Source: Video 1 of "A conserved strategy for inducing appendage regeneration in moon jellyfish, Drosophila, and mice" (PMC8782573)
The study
The authors amputate appendages in moon jellyfish, adult Drosophila and adult mice, and test how nutritional and other physiological factors affect what happens at the injury. The jellyfish work uses ephyrae, the free-swimming juvenile stage of Aurelia coerulea (formerly A. aurita sp. 1), about 3 mm across. An uncut ephyra has eight swimming arms around a central stomach and feeding organ (manubrium). Each arm ends in paired flaps (lappets) and a sensory organ (rhopalium), and contains radial muscle and a circulatory canal.

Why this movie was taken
It is part of the basic description of ephyrae after injury. In the standard operation a cut across the body removes three arms; this animal was filmed 2 weeks after amputation. Single panel, greyscale transmitted light, apparently with no fluorescent marker. The recovery condition of this animal, the frame interval and the scale are not stated. There is no printed clock or scale bar, and many frames in the file are repeats.

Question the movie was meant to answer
How do the different parts of the ephyra, including the side that was cut, move when the animal pulses?

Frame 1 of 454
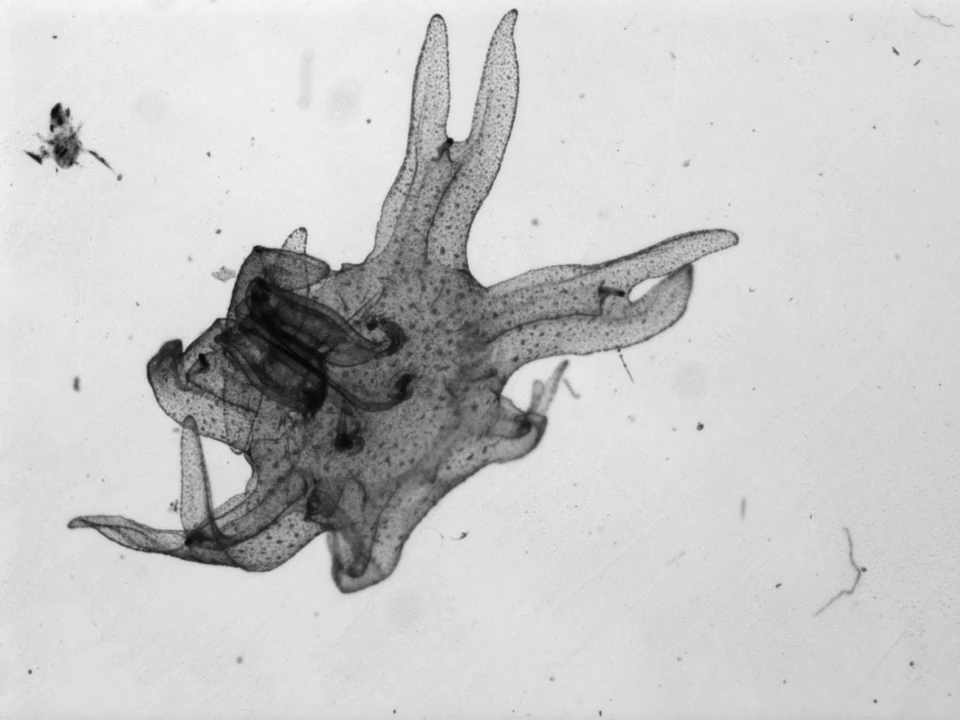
This ephyra is a swimming pump built from a stomach disc, muscular arms and elastic mesoglea. In Aurelia, pacemaker neurons in the rhopalia fire through the motor nerve net, and striated circular and radial muscle on the subumbrellar side then contracts almost together. The arms fold toward the mouth side, and the stretched mesoglea springs them back. Two weeks after amputation, the question is whether tissue on the cut side joins this stroke.

The animal keeps what appear to be five original arms. Two extend fully, each with long paired lappets and a dark rhopalium in the notch; a third reaches out on the far side, and two more are folded near the manubrium. The large manubrium has flopped over them, and curled gastric filaments show through the transparent disc.

Between the extended arms and the third lies a margin with two short projections, probably the amputated side. One ends in small, slender, lappet-like processes with a dark spot near their base, which suggests a partly regrown arm, possibly with a rhopalium; the other is blunt and folded. Overlap or bending could exaggerate their shortness. The spread arms suggest a mostly relaxed animal, but one frame cannot fix the stroke phase or show whether these projections contract.

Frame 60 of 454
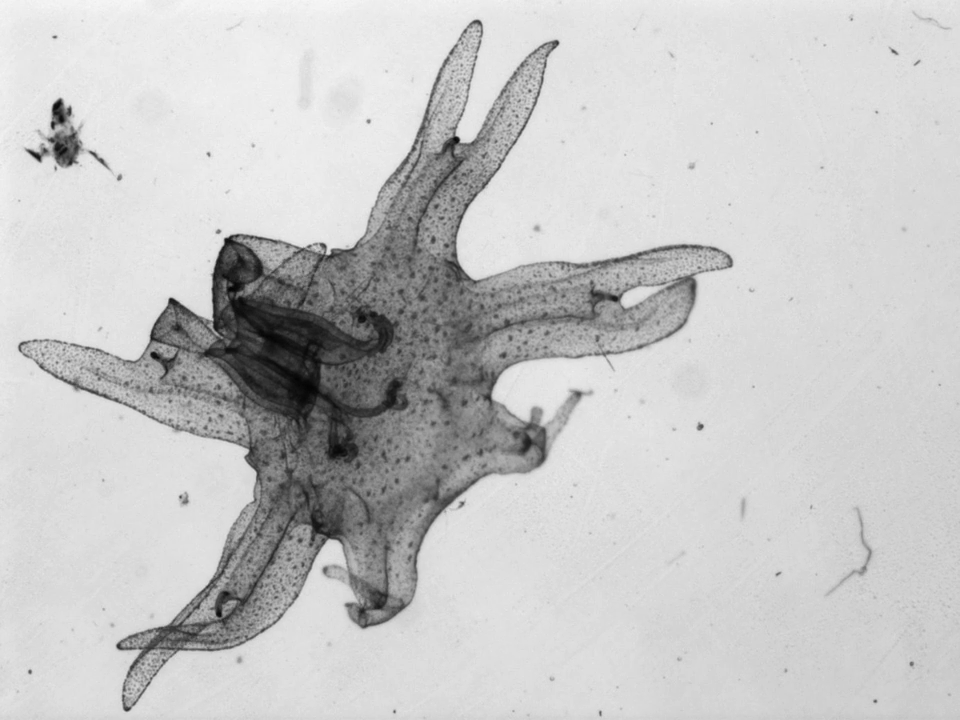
The ephyra is slowly opening its bent arms away from the mouth. No stroke is filmed before this, so the drive is uncertain: bent mesoglea may be recoiling after an unseen pulse, or muscle tone that held the arms toward the mouth may be fading. The arm beside the blunt projection swings outward and its lappets unfold, moving faster early and then slowing, which fits damped recoil or fading tone. The next arm unrolls a lappet, exposing its rhopalium, while the one beyond it stays mostly folded near the manubrium. The two arms already extended barely move, so opening is uneven; they may have reopened earlier or bent less.

The cut side takes part in this opening. The blunt projection unfolds outward and reveals a small slender process at its tip, so its bluntness was partly folding, and it too looks like a short, regrowing arm. The other short projection straightens slightly. The animal in frame 1 was therefore not mostly relaxed: several of its arms were still held bent. Opening alone cannot show whether the regrown tissue contracts itself or is carried passively by the disc.

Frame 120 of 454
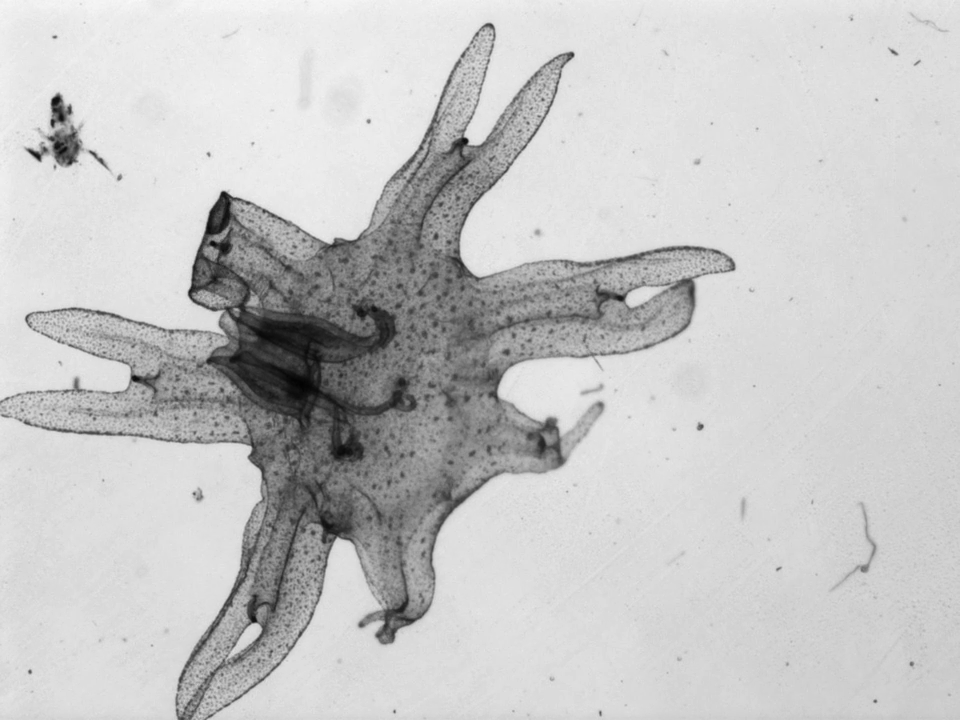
The ephyra keeps opening, its tissue unrolling from base to tip, whether by mesoglea recoil or by slowly fading muscle tone, against water drag that resists the broad lappets most. The folded lappet of the arm beside the manubrium turns edge-on and then flips outward within two or three camera images, its tip still curled, before straightening more slowly. That sequence suggests a fold giving way. The next arm lifts off the manubrium and uncovers its rhopalium, but its lappet tips stay rolled inward; contact with the manubrium may have held it back. The arm next to the cut side, which touches nothing, is also still straightening, and its crossed lappets begin to part, so obstruction cannot explain all of the slowness.

Both short arms on the cut side keep opening with the disc: one extends outward while its slender tip processes stay bent, and the other turns outward slightly. The regrown tissue therefore shares the opening, bending and returning with the rest. No new contraction appears, so whether it has working muscle of its own remains open.

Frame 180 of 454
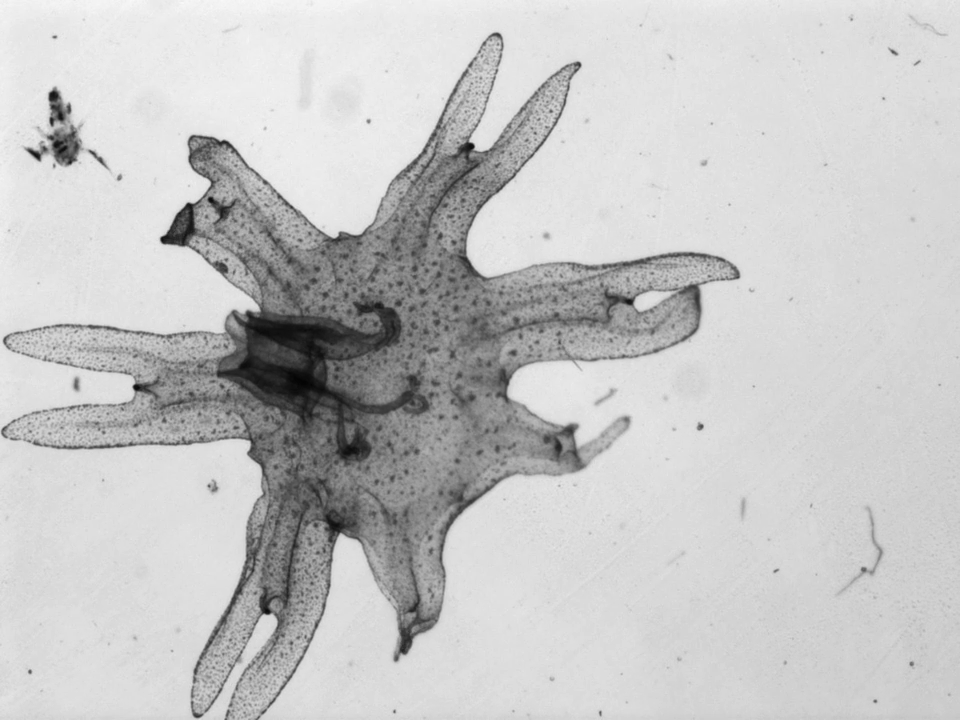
The ephyra is still opening, and the slow unrolling from base to tip is now nearly finished except at the most tightly curled ends. The arm that lay over the manubrium swings further out and its rolled lappets separate; one turns its tip outward while the other stays furled, so they open out of step, probably because local folds and drag differ between them. The arm next to the cut side uncrosses its lappets completely.

On the cut side, both short arms lengthen outward as their bends relax. One straightens the longer of its slender processes, while the other swings its bent tip outward. They open together with the disc and show no stroke of their own, which fits passive return or a shared loss of muscle tone. Only two short arms can be made out where three would have been removed, so replacement looks incomplete. In other work, cut Aurelia ephyrae re-space their remaining arms (PMC8156412), but one late animal cannot show directly whether that happened here. The manubrium's lips also fold closer together, perhaps by its own muscle or just by shifting.

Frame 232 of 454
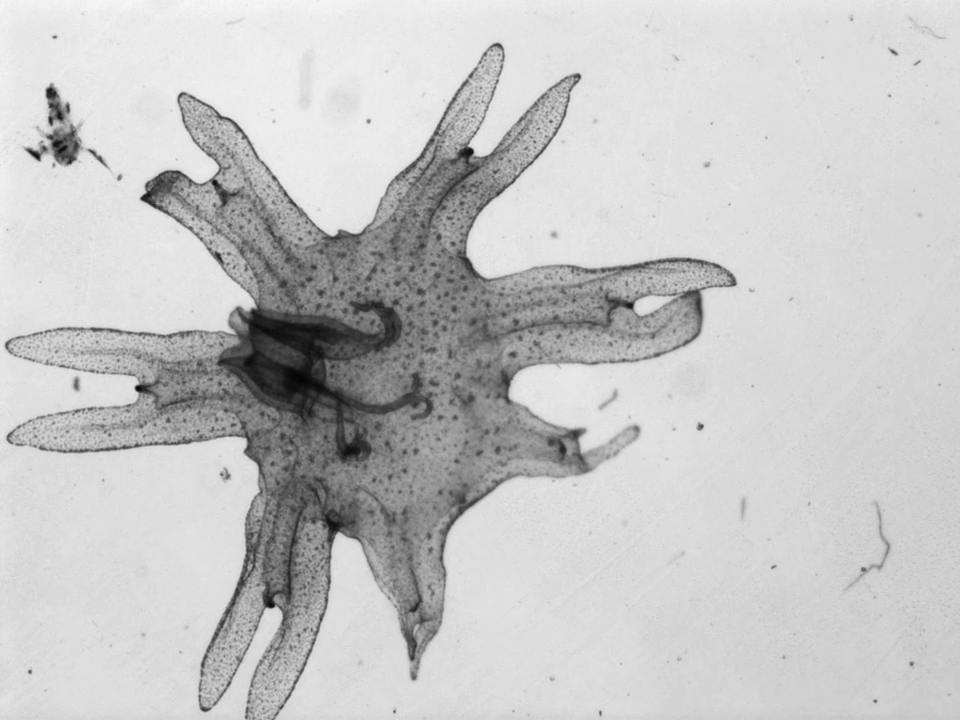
The ephyra finishes its slow opening locally, with no pulse: the disc and long arms hold nearly still while the last curled tips open. In the arm that lay over the manubrium, one lappet straightens first, and its partner then slowly unfurls but keeps a small fold at its end. The opening has now run through 54 evenly spaced camera images. Newly released ephyrae relax from a swim stroke in about 0.12 s (PMC10276012), so unless this was filmed at very high speed, ordinary recoil is too fast to explain it. Lingering muscle tone that fades slowly is the likelier cause, with weak spring force and drag delaying the thin tips.

On the cut side, the arm that first looked blunt straightens its bent tip into two slender, overlapping processes, while its neighbour's longer process reaches slightly further out. Both arms stay shorter and narrower than the original arms even when mostly unfolded, so their small size is not just a bending effect. They remain flexible, but only a contraction could show whether they join the power stroke. Slight inward shifts of the extended arms are too small to count as its start.

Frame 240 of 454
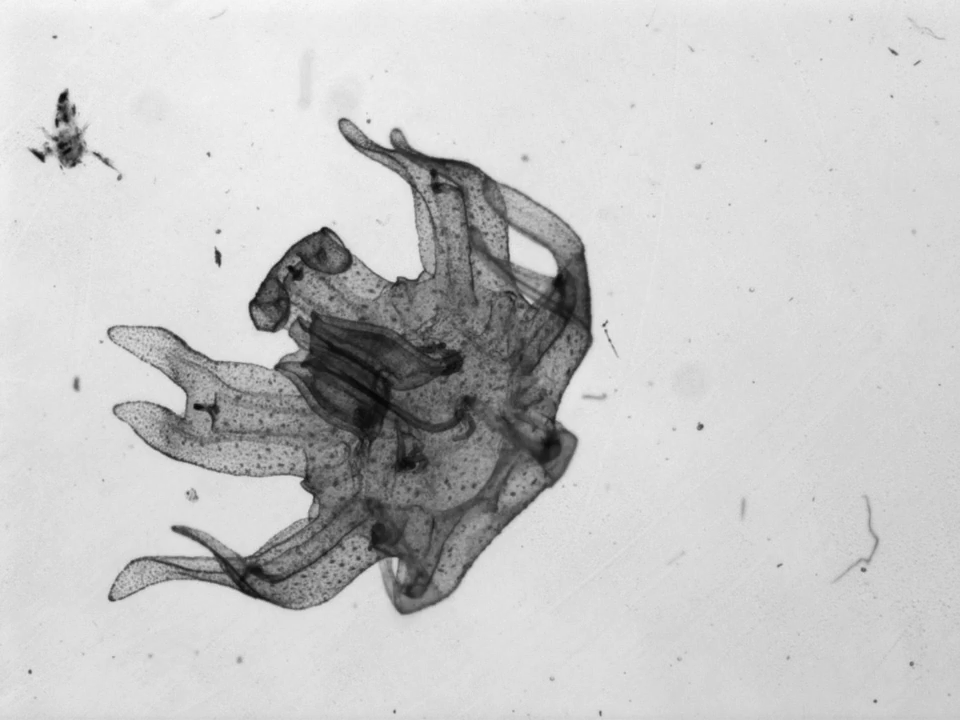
The ephyra fires its power stroke, and the cut side joins it first. A crease rings the stomach, consistent with circular muscle tightening, probably after a rhopalial pacemaker excites the motor nerve net. In that first image of the stroke the margin carrying the two short arms is already folded strongly while most long arms remain spread. One image later the long arms reach their deep bend: the one beside the cut folds across the next, the one on the opposite side of the cut sweeps inward, and the arm near the manubrium curls its lappets. By then the crease has largely faded and the cut margin has begun to unroll, so the disc is already letting go while the arms are still closing.

The short arms bend at their bases while their slender tips trail outward, as drag would produce; the tips then flip inward as the bases reopen. The crease continues past them, so the cut-side disc probably contracts actively; whether muscle inside the short arms adds force is still unclear. The arm beside the manubrium, facing away from the cut, bends least. The whole body shifts toward the cut side, suggesting uneven thrust, although tilt and nearby surfaces could contribute.

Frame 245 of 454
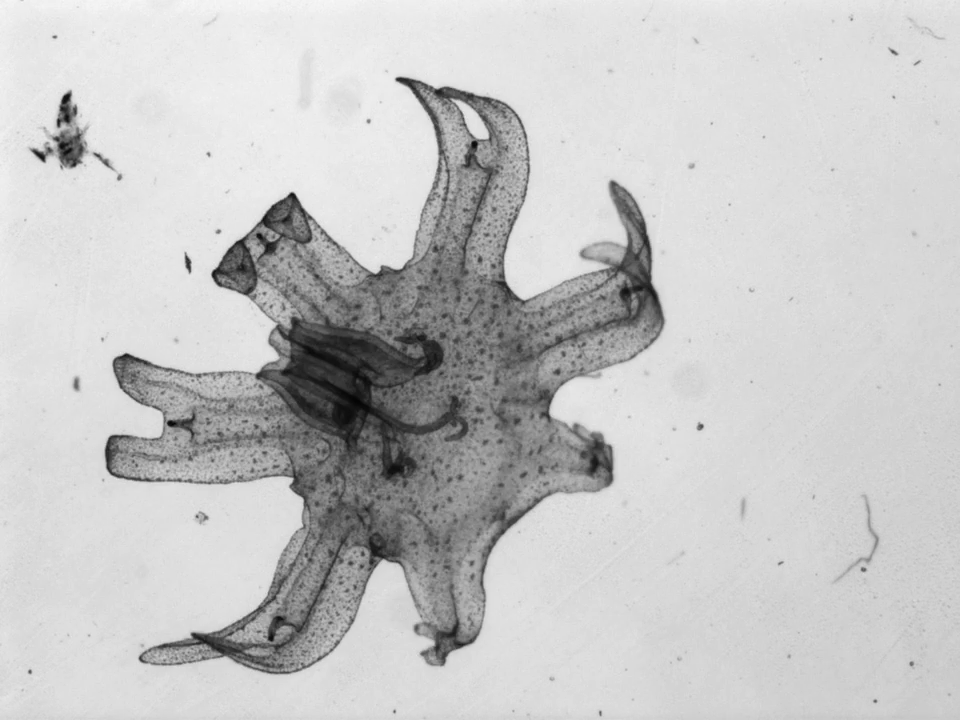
The ephyra has switched from power stroke to recovery, and its disc and arm bases spring open first. The crease around the stomach is gone and the disc lies flat, as expected once circular muscle relaxes and bent mesoglea releases its stored energy. The bases of the long arms reopen within a single camera image, whereas the slow opening at the start of the film took many images to swing an arm base outward. This quick return looks like true elastic recoil, and it makes fading muscle tone the likelier account of the earlier opening.

The long arm next to the cut swings back out from across its neighbour, but its lappets still point inward. Lappet ends also fold over on the arm near the manubrium and on the arm that bent least, perhaps from drag on the outward swing or lingering contraction.

Both short arms reopen with the disc: their bases extend while their small tips stay crumpled. The cut side thus recovers in step with the original side, probably through shared elastic tissue. This does not show that the short arms have working muscle of their own.

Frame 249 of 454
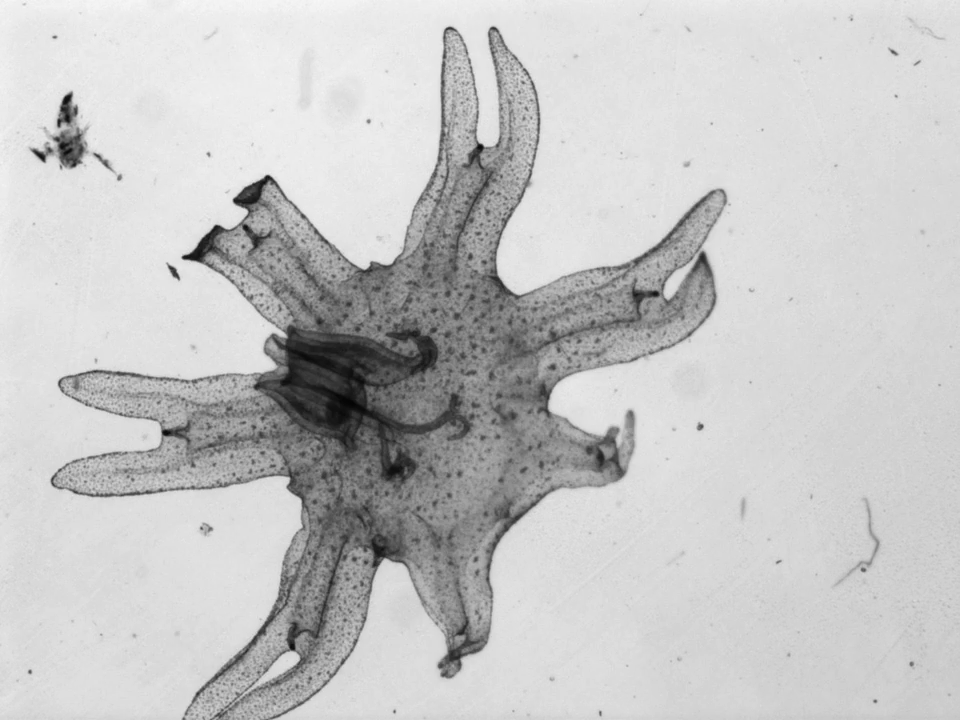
The ephyra's recovery wave now reaches the arm ends: the disc barely changes, but most lappets unroll together, as expected if mesoglea recoils once muscle relaxes. The long arm next to the cut uncrosses its lappets and swings them outward, leaving one tip bent. The next arm and the one on the other side of the cut straighten, and the arm that bent least opens fully. Only the arm near the manubrium keeps both lappet ends folded, so the lag probably reflects local fold shape and drag.

On the cut side, one short arm flicks its slender process outward, while the other lengthens slightly with its tip still crumpled. The regrown tissue is flexible enough to recoil with the original arms, which does not reveal its own muscle.

Two camera images have been enough to open arms that needed more than twenty at the start of the film. Drag on the lappets was the same then, so the first opening was probably paced by muscle tone fading slowly, not by drag on a free recoil.

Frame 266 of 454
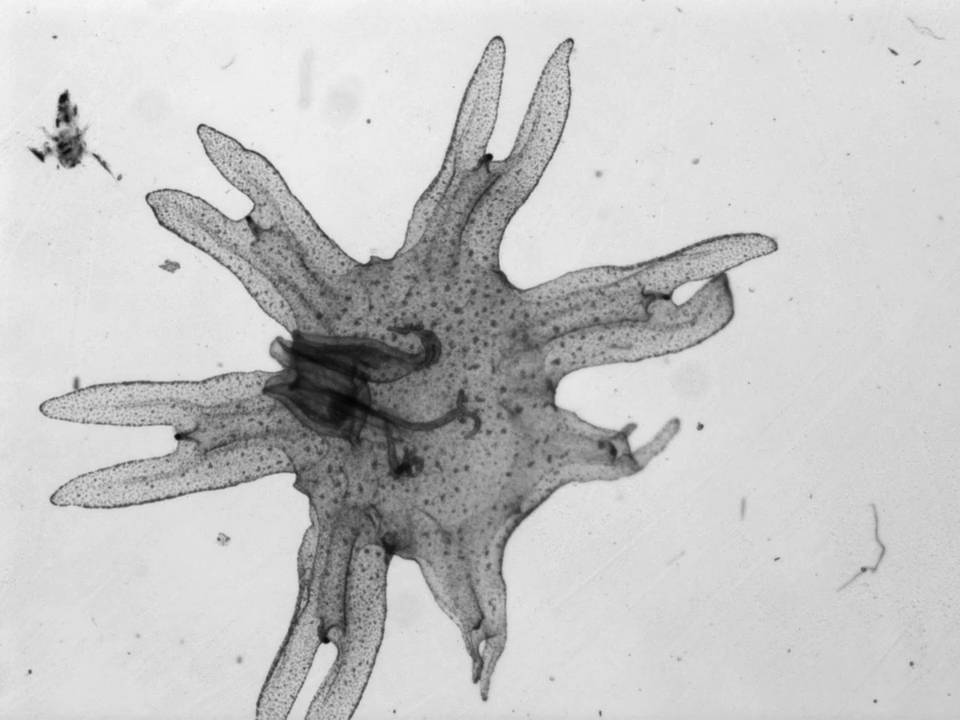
The ephyra is completing its recovery stroke at the lappet ends while the disc stays almost unchanged, which fits mesoglea unbending the last thin folds against drag. The arm near the manubrium, the laggard before, unrolls both lappet ends nearly together, opening quickly at first and then more gradually, as expected when bent tissue spends its stored energy. The next long arm and the long arms flanking the cut also straighten, yet one lappet beside the cut keeps its bent tip, so local folds still set the timing. From deepest bend to spread arms takes about six camera images, roughly a ninth of the opening filmed at the start.

On the cut side, one short arm swings its slender process outward beside a much shorter partner. The other uncrumples, and its two narrow processes now separate clearly. Both short arms thus have paired tips, probably small, unequal lappets, so they have begun to form the arm's pattern while still undersized. Their opening still looks passive; whether they contain working muscle remains untested.

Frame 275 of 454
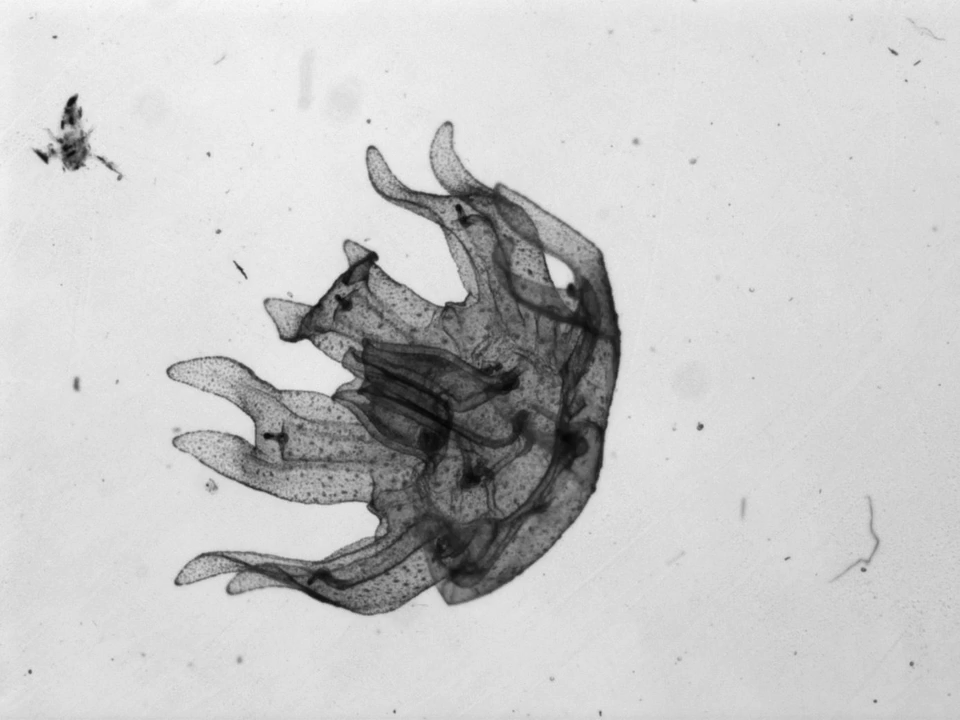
The ephyra fires a second full power stroke, and the cut side again leads. The margin bearing the short arms folds, and one short arm bends sharply while its slender processes still point outward; the adjacent long arm begins to shorten in view. Creases already arc around the stomach, yet the arms farthest from the cut stay spread. The fold in the margin runs on between the bases of the two short arms, so the disc edge is bending at the same moment as the short arm. Muscle at its base could be active, or the contracting disc could be carrying it. The early start could reflect a nearby rhopalial pacemaker, thinner and more easily bent tissue, or a turn, since in most scyphozoans the inner side of a turn contracts earlier and more strongly (PMC6999044).

The next camera image already shows the whole body closed: the cut margin and its arms fold over the disc, and the far arms curl inward with lappet ends flared outward, as drag on thin tips would produce. The body shifts toward the cut side again, consistent with uneven thrust, although tilt exaggerates it.

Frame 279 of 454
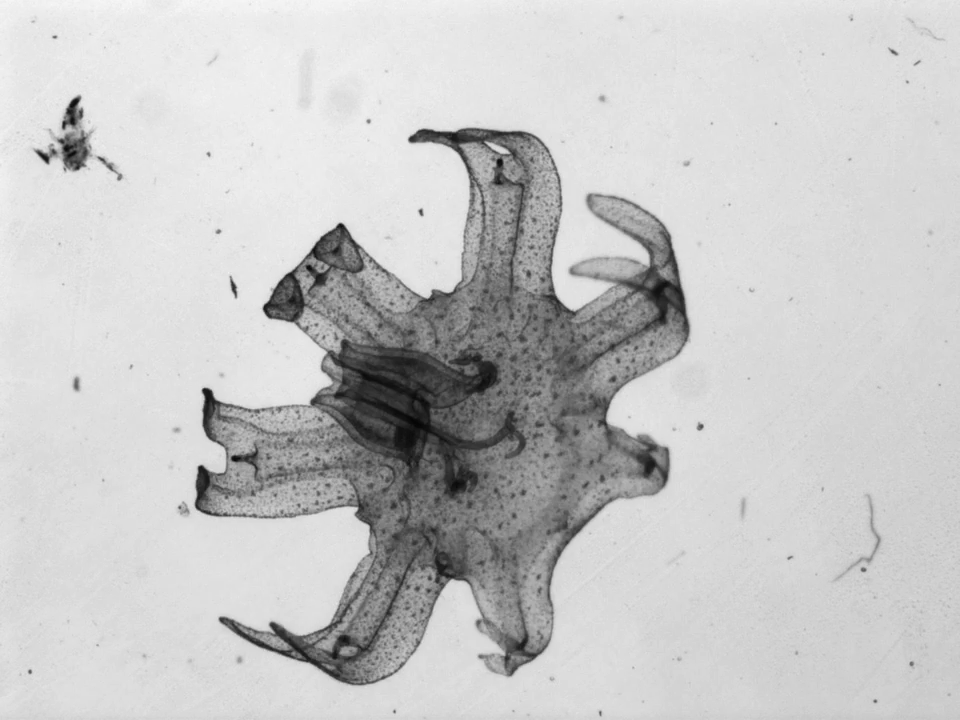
The ephyra has relaxed from its second power stroke. Its disc and arm bases spring flat within a few frames, as expected when circular and radial muscle let go and bent mesoglea returns its stored energy. The creases around the stomach vanish and the cut margin unfolds from over the disc.

Meanwhile the lappets reverse their bend. Ends that pointed or flared outward at closure now curl toward the mouth side, most clearly on the two arms facing away from the cut. Thin tips that lag behind both closing and opening point to water drag, which makes lingering contraction, my alternative after the first pulse, less likely. The long arm next to the cut again opens with its lappets pointing inward, so the sequence repeats between pulses.

Both short arms swing out with the disc, their tips still folded like the original lappets. The cut side therefore shares this fast recoil, but the opening adds no evidence for muscle inside the regrown arms.

